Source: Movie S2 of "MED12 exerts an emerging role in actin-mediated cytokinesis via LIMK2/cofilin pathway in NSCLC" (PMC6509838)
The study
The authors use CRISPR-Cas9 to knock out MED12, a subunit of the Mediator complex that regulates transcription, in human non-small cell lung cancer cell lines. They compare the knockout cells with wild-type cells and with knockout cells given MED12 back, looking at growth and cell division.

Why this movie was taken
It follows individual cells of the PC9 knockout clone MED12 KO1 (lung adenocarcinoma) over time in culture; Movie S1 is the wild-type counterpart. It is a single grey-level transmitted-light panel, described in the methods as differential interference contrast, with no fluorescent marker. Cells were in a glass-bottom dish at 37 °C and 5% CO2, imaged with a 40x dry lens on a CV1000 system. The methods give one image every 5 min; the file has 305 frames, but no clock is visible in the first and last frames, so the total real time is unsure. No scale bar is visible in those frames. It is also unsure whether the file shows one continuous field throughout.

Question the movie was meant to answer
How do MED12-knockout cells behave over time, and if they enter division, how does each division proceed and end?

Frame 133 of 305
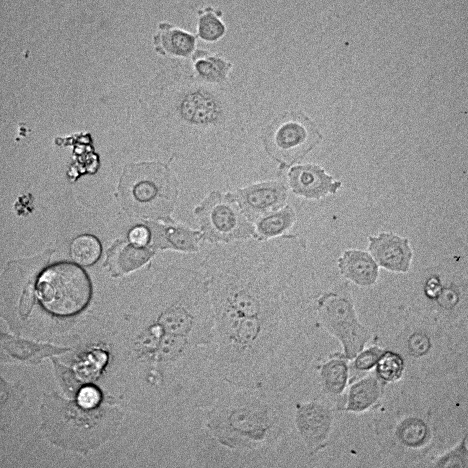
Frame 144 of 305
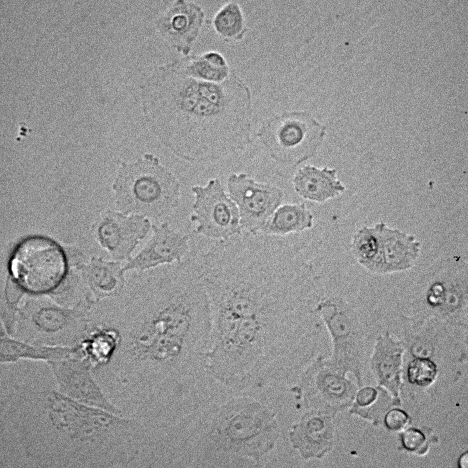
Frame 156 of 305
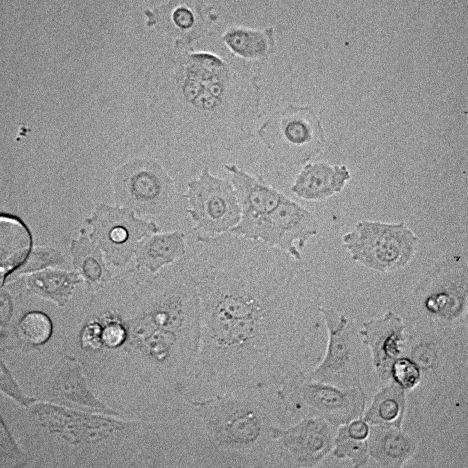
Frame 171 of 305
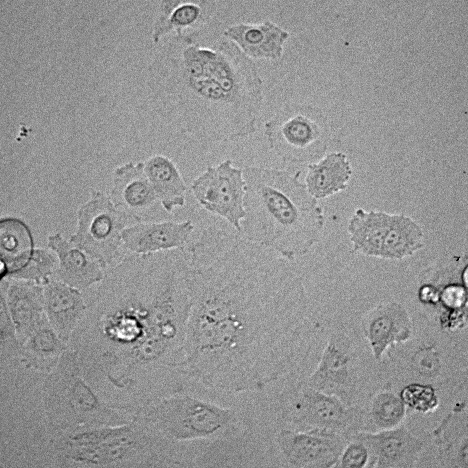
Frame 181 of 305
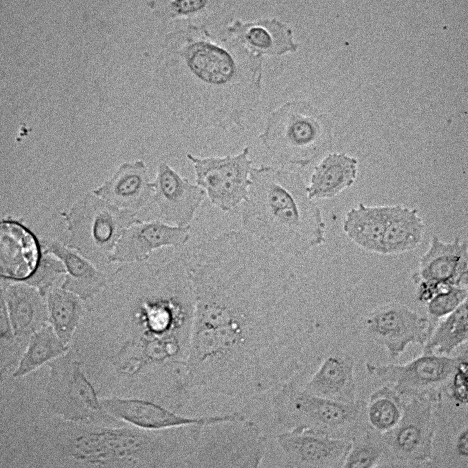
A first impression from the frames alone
The small sister caps the giant as a crescent, disappears, and a small living cell later comes away as the giant's sphere dies: possible cell-in-cell episode. In the frames: the small third product lies on the giant's nuclear region, becomes a dark double crescent by frames 144–148 and only an arc by 156. The region then becomes a sharply bounded oval with curved internal partitions (from about 181–192) and a ringed sphere by 226. At 234–235 a large sphere and a small grey cell lie apart; the sphere blebs and dies while the small cell persists at 244–252. Established knowledge: crescent nuclei around a rounded body are a hallmark of cell-in-cell structures. Inference: one sister may have wrapped or entered the other for about 80 frames and then escaped. This accounts for the crescent, the sharp ring and the two bodies together, whereas packing of nuclear lobes explains only the partitions. The survivor's identity is unproven.

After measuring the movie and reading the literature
Small sister cell outlives its dying giant sister
In one event, the small third product of a three-way division slid into the outline of the giant formed by its two rejoined sisters, and about 80 frames later, when the giant rounded up and died, a small living cell was left at that spot; stacking of the two cells explains this more simply than one being inside the other.

What cannot be tested comes first: with no z-sections and no membrane or sister label, this movie cannot show whether one cell was inside the other. Everything below is one event in one movie.

A MED12-knockout cell divides three ways at 53-57. Two products rejoin into a flat giant by 65-68 and the smaller third stays outside. I followed it until it met the giant's centre.

Much of the first reader's description holds. A dark cap with a bright outer edge forms on the sister's far side, the bright line between the cells falls from 32-45 to 13-15 grey levels by 150-152, and the giant's compact region, 939-1136 px through frame 147, becomes 1644-1908 px at 157-175. The sister measured about 650-710 px. The gain fits her joining the region, but it does not last: the oval tightens to 1267 px at 192 and varies later. Inside it, two adjoining lobes can be seen at several stages, and at about 204-220 a curved line cuts off the end that holds them. At 233-239 the giant rounds, lifts and dies, leaving a small cell (712-823 px) with a two-lobed nucleus. No other cell enters, so this is probably the sister (inference; lobes were not tracked through every frame).

Cell-in-cell is not established. The crescent faces away from the giant and no vacuole is visible. The best test available is another crossing in the same movie: at about 46-70 a cell passes the margin of a second giant, flattens, fades, shows the same bright edge with a dark inner side, and emerges (1 of 1). Simple overlap therefore produces the first half of the picture. The crossing outlines at 234-236 fit stacking too. Against overlap, the control is shorter and crosses thin margin, and both bodies share one sharp ring for some 45 frames. A neighbour with a similar ring divides normally. I favour overlap at 62%.

The paper apparently shows this cell in Fig. 4c as a multinucleated cell that 'crashed'. It mentions neither the sister nor the survivor, though both are visible. Its 20 h outline probably includes both cells. Figs 3 and 6 add nothing on this event.

Surviving inner cells, dying outer cells and entosis into giant cells are in print; the nearest opened paper is PMC9489212. Only the sister relation would be new. None of the three other movies shows a comparable pair. A membrane dye with z-stacks would decide.

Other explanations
1. Transient cell-in-cell, about 23%. For: one sharp outer ring with a curved line cutting off a two-lobed body inside at about 204-220; release when the partner dies. Against: no vacuole space; cap faces away from the giant; the overlap control makes the same bright edge; an ordinary neighbour (about x 302, y 163) also has a dark-ringed centre and then divides at about 226-230.
2. Fusion followed by a late split, about 10%. For: sisters rejoin here at 62-68; the dividing line weakens at 148-152. Against: curved internal line later; a split would have to finish in one or two frames. The paper's two-colour test does not exclude fusion of sisters, which share a colour.
3. Unequal division of the giant at 233, about 3%. Against: lobes still visible at 232, two bodies by 234-235.
4. Unrelated cell arriving, about 2%. Against: none seen at 224-239.

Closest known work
Nearest opened: PMC9489212 (passages): tumour cells attacked by T cells form transient cell-in-cell structures; outer cells die, inner cells later separate alive. Same: one partner dies, the other survives. Differs: immune-induced, labelled membranes, not sisters.
PMC7563411 (passages): review; inner entotic cells can persist and leave the host.
PMC5505699 (passages): mitosis can drive entosis in adherent cells; hosts are often multinucleate; the inner cell usually dies.
PMC9957731 (passages): giant cancer cells take in small cells by entosis in labelled time-lapse of ovarian cancer organoids.
PMC9816111 and PMC6721694: abstracts only.
Left as new: only the sister relation and the three-way division origin, in one unlabelled event.

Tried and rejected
Threshold segmentation failed and was replaced by a hand-centred radial outline checked by eye, which itself failed on the ordinary neighbour and on the survivor at 238. A radial profile of the giant's margin was lost to a script error and not repeated. The far-side crescent was rejected as proof of cell-in-cell because a simple crossing in the same movie gives a similar edge. The sharp ring was rejected as proof because an ordinary neighbour has one. My earlier view that the sister could not be seen at all inside the oval was dropped after a check. Searches for MED12 with cell-in-cell and for underlapping cells found no direct match.

